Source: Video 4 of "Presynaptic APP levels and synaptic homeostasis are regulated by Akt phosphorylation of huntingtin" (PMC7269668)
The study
The authors grow mouse embryonic cortical neurons in three-compartment microfluidic chambers that form an oriented corticocortical network, and test what the kinase Akt and the scaffold protein huntingtin (HTT), which Akt can phosphorylate at serine 421, do in APP transport.

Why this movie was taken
It compares axonal transport under different Akt constructs and HTT genotypes. Presynaptic neurons carry APP-mCherry, which marks APP-containing vesicles (dark on a light background here). Three panels, left to right: wild type with Akt DN (apparently the kinase-inactive form called Akt-N in the text); wild type with constitutively active Akt (Akt CA); HTTSA neurons (homozygous knock-in, serine 421 replaced by alanine, so it cannot be phosphorylated) with Akt CA. Axons lie in microchannels, soma side at the top and terminals at the bottom, so anterograde vesicles move down. Spinning-disk confocal, day 13 in culture, 5 Hz for 60 s; clock printed. Scale bar 20 µm.

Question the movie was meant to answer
Does Akt activity affect the movement of APP vesicles along axons, and does any effect depend on HTT serine 421?

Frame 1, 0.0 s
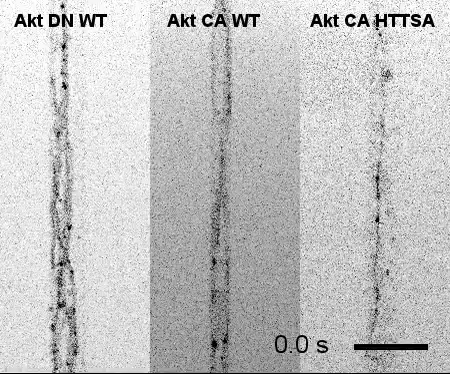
These cortical axons are the supply line between the cell bodies above and the synaptic terminals below. APP is made in the soma, packed into post-Golgi vesicles and carried along microtubules whose plus ends point toward the terminal. From other work, kinesin-1 drives the outward trip and dynein the return, while HTT scaffolds both motors on the vesicle. Phosphorylation of HTT at serine 421 has been reported to favour kinesin recruitment and outward movement of other cargoes. If Akt controls APP traffic through this site, active Akt should shift vesicle movement in wild-type axons but not in HTTSA axons, where alanine cannot accept the phosphate.

At time zero, APP-mCherry has already entered the axons in all three conditions, appearing as compact spots, probably vesicles or small clusters of them, over a fainter signal that may be unresolved carriers. The Akt DN channel holds several intertwined axons with many spots; the Akt CA wild-type channel has about two strands; the HTTSA channel has mainly one thin, sparsely loaded process. These differences probably reflect axon number and expression as much as Akt, so vesicle density cannot be read as transport. A single frame also cannot separate moving from paused vesicles or reveal direction; displacement over the coming seconds must do that.

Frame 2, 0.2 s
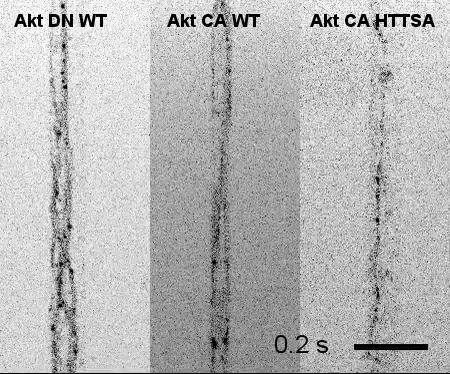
No APP vesicle makes a clear run in any genotype over this 0.2 s, which is too short to judge motor-driven movement. In other work, kinesin-1 carries APP outward at roughly 1-9 µm/s (PMC3889811), so a vesicle in full motion would advance only about 0.2-1.8 µm here, against a blurred spot about 1 µm wide.

The most distinct APP-mCherry spots stay in place in all three conditions: along the Akt DN axons, near the terminal end of the Akt CA wild-type axons, and in the middle of the HTTSA axon. This rules out only very fast movement for those spots; they could be paused, tethered or under way. The fainter signal between them, and the diffuse patch beside the HTTSA axon, change texture, but with so few photons per exposure this is probably noise rather than vesicles moving. Neither Akt activity nor serine 421 can be judged yet.

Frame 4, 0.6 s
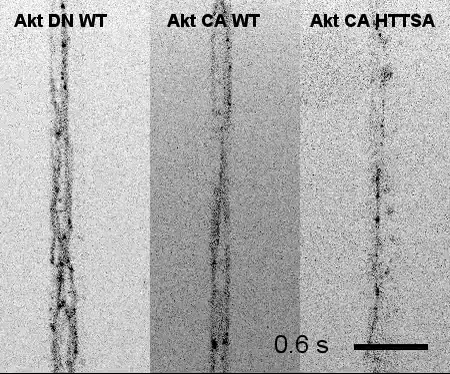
The brightest APP carriers are paused or moving very slowly in all three conditions. Over 0.4 s, a vesicle running at 2-3 µm/s would advance about 1 µm, enough to see here. Yet the distinct spots hold their places along the Akt DN axons, as do the pair near the terminal end of the Akt CA wild-type axons and the chain in the HTTSA axon. These carriers may have their motors disengaged or held in balance, or be tethered to the cytoskeleton; some could be larger APP-containing endosomes or vesicle clusters. Because stationary carriers occur in every condition, their presence alone says nothing about Akt or serine 421.

Fast vesicles may be hidden in the dimmer APP-mCherry signal, where spots flicker without tracing a path. The small faint patches beside the HTTSA axon stay in place, so they are probably real APP-containing structures, perhaps in a neighbouring faint neurite, even though their texture fluctuates with noise.

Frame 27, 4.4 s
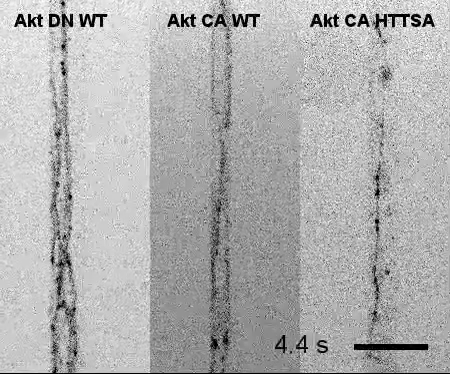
Two populations of APP carriers are now separating: an anchored set, and a set already running in both directions. The pair near the terminal end of the wild-type Akt CA axons, several spots along the Akt DN axons and the central HTTSA chain have barely moved in 3.8 s, enough time for a 2 µm/s vesicle to cover over 7 µm. These carriers are truly paused, or probably tethered or held by inactive or opposed motors.

Between them, a faint carrier in the wild-type Akt CA axons covers about 19 µm toward the terminal without stopping, at 5-6 µm/s, and is now the compact spot midway along. Kinesin-1 probably drives it. In the HTTSA axon another carrier passes the central chain outward, about 15 µm at 4 µm/s, while a distal one returns about 6 µm at 1.5 µm/s. The Akt DN axons return cargo: one carrier midway moves about 7 µm toward the soma (1.8 µm/s), and two near the soma end move back 4-5 µm. Outward transport therefore runs without phosphorylatable serine 421, but single runs say nothing about how often.

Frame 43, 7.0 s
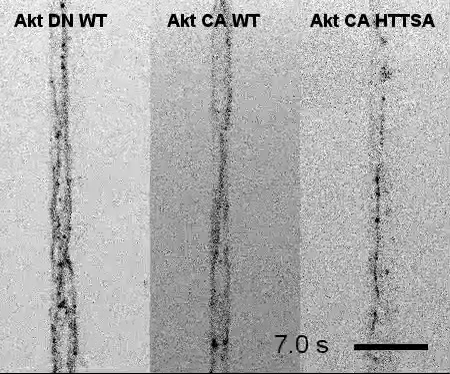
The anchored APP carriers have stayed put for another 2.6 s, in which a 2 µm/s vesicle would cover about 5 µm. Paired spots and a lone spot just distal to them in the central HTTSA axon, spots along and at the distal crossing of the Akt DN axons, and the terminal-side pair in wild-type Akt CA axons all persist. Pauses this long favour tethering or disengaged motors over a brief stall, and occur in all three conditions.

Kinesin-type transport continues past them. The fast carrier in the wild-type Akt CA axons runs on about 11 µm toward the terminal by 6.3 s, still at 5-6 µm/s, before it is lost among the branching strands. The fast HTTSA carrier also runs on, about 12 µm outward at 4-5 µm/s, and a new spot enters the soma-side HTTSA axon heading the same way, about 3 µm at 2 µm/s. A distal HTTSA carrier meanwhile returns about 8 µm at 3 µm/s. In the Akt DN axons the midway carrier keeps creeping back, about 4 µm. Movement in both directions thus coexists with long anchoring, and Akt's effect on the balance remains unresolved.

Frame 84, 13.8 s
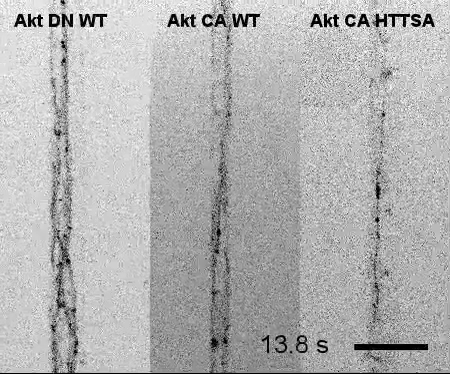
APP carriers now travel both ways in the HTTSA axon. The soma-side spot advances about 4 µm toward the terminal in the first 3 s (roughly 1.2 µm/s), then stalls. The proximal member of the central pair creeps outward about 3 µm at just under 1 µm/s until it merges with its partner and pauses, so its earlier stillness was a pause rather than a firm tether. A fast distal carrier runs outward another 11 µm by 10 s. Against this flow, one carrier returns about 16 µm at 2-2.5 µm/s, passing the fixed spot distal to the pair, and a second follows about 9 µm at nearly 3 µm/s. Kinesin and dynein probably drive these opposite runs; serine 421 phosphorylation is essential for neither, though it could still change their frequency or speed.

In wild-type Akt CA axons, a bright carrier midway along returns about 13 µm toward the soma from 9.7 s (roughly 3 µm/s), passing or leaving a parked spot, and another nearer the soma returns a similar distance at 3-4 µm/s. In the Akt DN axons, one carrier works back about 10 µm at 1.6 µm/s with short pauses, while several spots remain anchored.

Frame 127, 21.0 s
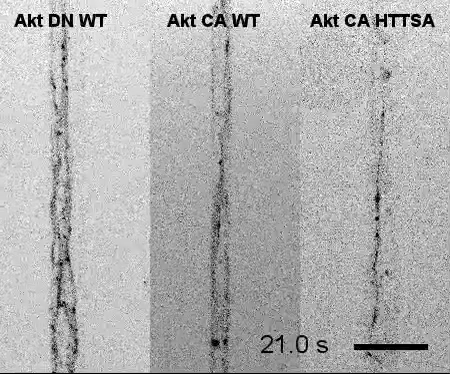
Dynein-type transport shows clearly in all three conditions. In the wild-type Akt CA axons, the bright carrier midway along travels back toward the soma about 19 µm in 7.2 s (roughly 2.6 µm/s) with no obvious stop, and a second, long-parked carrier sets off behind it after 17.5 s, covering about 6 µm. Such a sustained run suggests that dynein is fully engaged and kinesin offers little opposition, so constitutively active Akt does not abolish retrograde movement. In the last second another carrier enters from the soma end heading outward at about 5 µm/s. The terminal-side pair stays anchored, so motility differs between carriers in the same axon bundle.

In the HTTSA axon, at least three carriers return about 9-10 µm each at 2-4.5 µm/s; one emerges from the soma side of the central cluster, so cargo probably gets past it. The cluster itself restarts and creeps about 2 µm toward the terminal at 0.3 µm/s, while the soma-side spot stays stalled. In the Akt DN axons, a carrier returns about 10 µm toward the soma between 16.5 and 20 s (2.8 µm/s), past anchored neighbours. These tracks still cannot establish how Akt shifts the directional balance.

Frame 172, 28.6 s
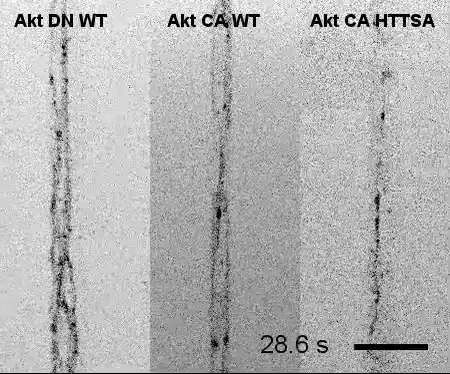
A kinesin-type run crosses the wild-type Akt CA axons against the returning traffic. The carrier that entered at the soma end covers about 45 µm toward the terminal in 7.6 s, at nearly 6 µm/s and with no obvious stop, reaching the midway region at 28.6 s. On the way it passes three carriers going the other way: the two already returning continue about 15 and 21 µm (2-3 µm/s), and a third returns about 17 µm at 2.5 µm/s, slowing as the fast one reaches it. The overlapping strands hide whether they share one axon. The outward carrier is about twice as fast as the returning ones, as expected if kinesin drives one and dynein the others. The terminal-side pair still holds its place.

The HTTSA axon mostly returns cargo: a spot distal to the stalled soma-side carrier moves about 8 µm toward the soma at roughly 3 µm/s and appears to join it, and a distal carrier returns about 21 µm at a similar speed. One fainter carrier probably moves outward, about 16 µm at 2.5 µm/s. Alanine at serine 421 therefore permits movement in both directions. The central cluster is now stalled.

Akt DN axons keep several anchored carriers and show no long run in this interval. Akt's effect on directional frequency remains open.

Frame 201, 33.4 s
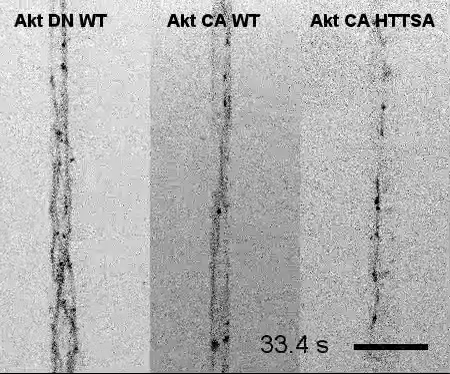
APP carriers make directed movements in all three conditions, with outward bursts in wild-type Akt CA and heavy return traffic in HTTSA. In wild-type Akt CA axons, the bright midway signal is the fast outward carrier passing over the third returning one: the returning carrier parks there, while the outward one continues some 14 µm in 2.4 s, still at 5-6 µm/s, before it is lost. From about 30 s another carrier leaves the soma end and covers about 17 µm outward at the same speed, crossing a returning carrier that has moved about 7 µm (1.9 µm/s) and then stops. Such long runs probably reflect kinesin staying engaged.

In the HTTSA axon, two distal carriers return about 15 µm each at 3-4 µm/s, and another emerges on the soma side of the central cluster. The soma-side carrier leaves its stall and creeps about 2 µm toward the soma, and a spot distal to the cluster closes in on it by about 3 µm. Two distal carriers go the other way, about 5 and 9 µm toward the terminal.

In the Akt DN axons, a carrier near the soma end creeps terminal-ward about 4 µm (0.8 µm/s) and a fainter one runs outward about 11 µm at 2.3 µm/s, so low Akt activity does not abolish anterograde movement. Akt's effect on frequency or speed remains unresolved.

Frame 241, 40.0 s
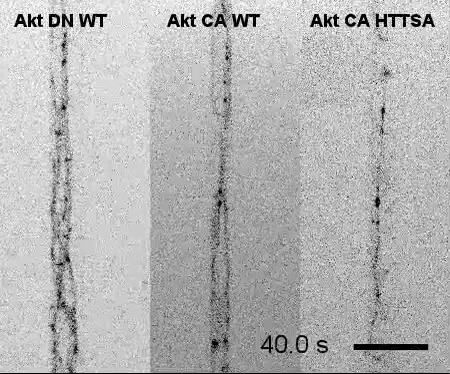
Anterograde motors can still run at full speed when Akt is inhibited. In the Akt DN axons, a new carrier enters from the soma side at about 35 s, passes an anchored spot and the carrier that had been creeping, which stays behind, and has covered about 20 µm by 40.0 s at 4-4.5 µm/s. Kinesin-1 probably drives it; the slow creep nearby was therefore a property of that carrier rather than a limit set by low Akt. Another Akt DN carrier returns about 10 µm to the soma end.

Wild-type Akt CA axons carry both directions at once. The parked midway carrier restarts at about 36 s and covers some 6 µm toward the soma (about 1.5 µm/s), so its stall was a reversible pause, probably ended by dynein engaging. An outward carrier runs toward it, crosses it at about 39 s and emerges on its terminal side, covering about 12 µm in the last 3 s (4 µm/s). It probably continues the earlier burst from the soma end, although a carrier parked on that route makes its identity uncertain. Nearer the soma, another carrier moves back about 5 µm at 1.5 µm/s while its neighbour stays fixed, so the axon is not drifting.

The HTTSA axon mainly returns cargo: one carrier runs about 13 µm away from the central cluster toward the soma, another reaches the cluster from the distal side, and a third covers about 12 µm and stops just short of it, all at 3.5-4 µm/s. The cluster stays put.

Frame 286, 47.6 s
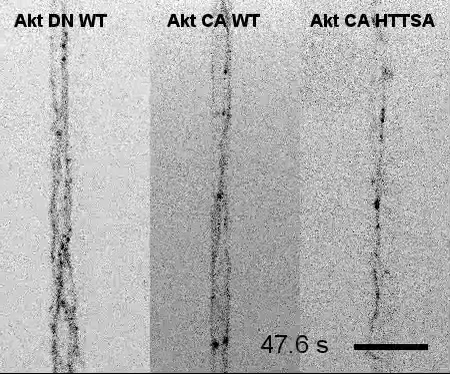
Long outward runs dominate the fastest traffic in the wild-type Akt CA axons. The outward carrier that had just crossed the midway carrier runs another 12 µm toward the terminal by 42.7 s (roughly 4.5 µm/s) and is then lost. On the neighbouring strand a second carrier sets off near the soma end at about 40.6 s and covers about 43 µm by 47.4 s at 6 µm/s, apart from a brief gap where it is too faint to follow. Kinesin probably drives both. The midway carrier itself ends its return, slips about 4 µm terminal-ward, then dithers within 2 µm, as if neither motor wins. Nearer the soma, one spot creeps outward about 4 µm from 42.5 s and another about 4 µm after 46 s, at different times and with the terminal-side pair fixed, which argues against axon drift.

In the Akt DN axons, the fast carrier also keeps running outward, about 39 µm in 7.6 s (5 µm/s), past anchored neighbours. Two carriers leave an anchored site farther along and start creeping toward the soma, one by about 5 µm (0.8 µm/s).

The HTTSA soma-side spot splits into two that stay about 3 µm apart, and a carrier from near the central cluster returns about 10 µm toward the soma at 3 µm/s, pauses and restarts. Outward bursts are thus available with low or high Akt activity; their frequency remains unresolved.

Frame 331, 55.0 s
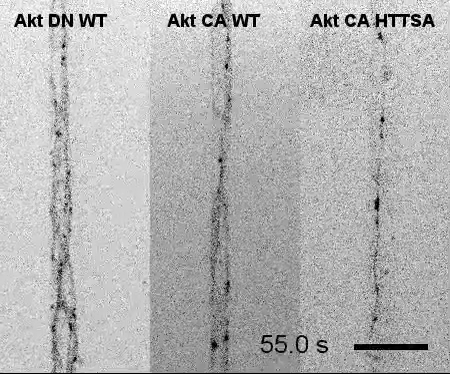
Traffic runs both ways in the wild-type Akt CA axons. The midway carrier moves about 10 µm toward the soma in 4.4 s (2.4 µm/s), then pauses with a small forward slip. On one distal strand, a second carrier covers about 7 µm toward the soma between 51.4 and 55.0 s at a similar speed. This pace fits dynein. The two spots near the soma that had crept outward move back by about 1.5 and 4 µm, then nearly stop. Meanwhile a faint carrier runs outward about 22 µm through the distal region at 6 µm/s, probably the fast one from the previous interval, and another passes the midway carrier outward at about 2 µm/s. Reversals by the same carriers suggest that both motors stay bound and control alternates, so constitutively active Akt does not lock them into outward movement. The terminal-side pair remains anchored.

In the HTTSA axon, one of the soma-side spots advances about 5 µm toward the terminal from 50.0 s, starting near 1.7 µm/s and stopping, while a distal carrier starts back from 53 s, covering about 10 µm at 5 µm/s. The central cluster stays stalled.

The Akt DN axons also show both directions: the fast outward carrier crosses the remaining 21 µm to leave the field at the terminal end by 54.3 s, and two carriers return about 18 and 11 µm (1.5-2.5 µm/s) between anchored neighbours.

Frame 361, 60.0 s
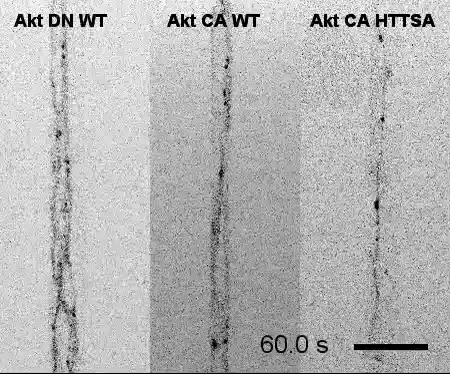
Return traffic leads in the HTTSA axon over the last few seconds, whereas the wild-type Akt CA axons carry both directions. In wild-type Akt CA axons, the midway carrier changes direction twice: it slips about 8 µm terminal-ward between 56 and 58 s (4 µm/s), stops, then returns about 6 µm at nearly 4 µm/s. Alternating control by bound kinesin and dynein is a likely cause. The distal-strand carrier continues about 8 µm toward the soma, slowing from about 3 to under 2 µm/s before fading. Two carriers enter from the soma end heading outward, the faster covering about 17 µm at 5 µm/s, and one or two more move outward among the midway strands.

In the HTTSA axon, the distal carrier covers about 14 µm toward the soma at 5 µm/s, then stops about 10 µm short of the central cluster, so blocking serine 421 phosphorylation leaves fast retrograde transport intact. The soma-end carrier that had advanced reverses at 56.5 s and returns about 13 µm at nearly 4 µm/s, passing its fixed neighbour, and another leaves the cluster's soma side.

In the Akt DN axons, two carriers keep returning, by about 4 and 11 µm. Overall, low Akt does not abolish outward transport, and serine 421 phosphorylation is required for neither direction. Whether Akt shifts speed, run frequency or directional balance through this site needs tracks from many axons.

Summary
Cortical axons carry APP from soma to terminal and back. From other work, kinesin-1 drives the outward trip (PMC3889811), dynein the return, and HTT scaffolds both motors. Here the carriers split into an anchored and a mobile population. Over 60 s, the terminal-side pair in wild-type Akt CA axons and several Akt DN carriers held their places. In HTTSA, a central carrier crept several µm toward the terminal, merged with a neighbour and stalled.

Mobile carriers ran, paused and reversed in every condition. Wild-type Akt CA axons sent repeated long outward runs at about 4.5-6 µm/s (from about 1, 20, 30 and 41 s, each about 30-60 µm; the third may be two carriers), past cargo returning at 2-3 µm/s. The HTTSA axon sent one comparable outward run (0-10 s, 4 µm/s), a few shorter ones and about ten returns longer than 10 µm, at 2-5 µm/s. Akt DN axons sent one carrier across the whole field (35-54 s, 4.6 µm/s) and returned at least four over about 10-24 µm at 1.5-3 µm/s.

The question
The movie answers this only partly. It sets firm limits: low Akt activity does not abolish fast outward movement (Akt DN, 35-54 s); active Akt does not lock carriers outward (wild-type Akt CA returns, 12-28 and 47-58 s); phosphorylatable serine 421 is not essential for either direction.

It also leans one way. Long fast outward runs are most frequent with active Akt and normal HTT, and traffic leans toward the soma when serine 421 cannot be phosphorylated, as expected if Akt favours kinesin through this site. The study's recording without Akt constructs shows a similar contrast: several fast outward runs in a wild-type axon, mostly returns in HTTSA. But each condition is one field, axon number and loading differ, and crowding hides part of the Akt DN traffic, so this is a suggestion rather than a measured effect. An answer needs kymographs from many axons, plus HTTSA with Akt DN.

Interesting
1. The anchored pair in wild-type Akt CA axons sits at the same level on neighbouring strands. This could mark an axon contact, a presynaptic site or a larger endosome. The anchoring is certain; its cause is a guess. Synaptic and Rab7/LAMP1 markers, with longer imaging, would test it.

2. The midway carrier in wild-type Akt CA axons returns, parks for about 7 s, returns again, dithers, runs back, slips outward about 8 µm and returns once more by 60 s. Opposing motors may remain bound and alternate. Confidence is fairly good, because its neighbours do not share these steps, though crossings with other carriers could swap identities. Acute dynein or kinesin-1 inhibition would test it.

3. The central HTTSA cluster creeps, merges and stalls, yet other carriers appear on its far side in both directions, outward at 0-4 s and toward the soma at about 14, 27 and 33 s. It is therefore probably not a complete roadblock; a maturing endosome held at the axon's edge or on its own microtubule could explain it. Confidence is low, because it is one axon and merging may be only optical overlap. Two-colour super-resolution imaging with microtubule labelling, compared with wild type, would test it.

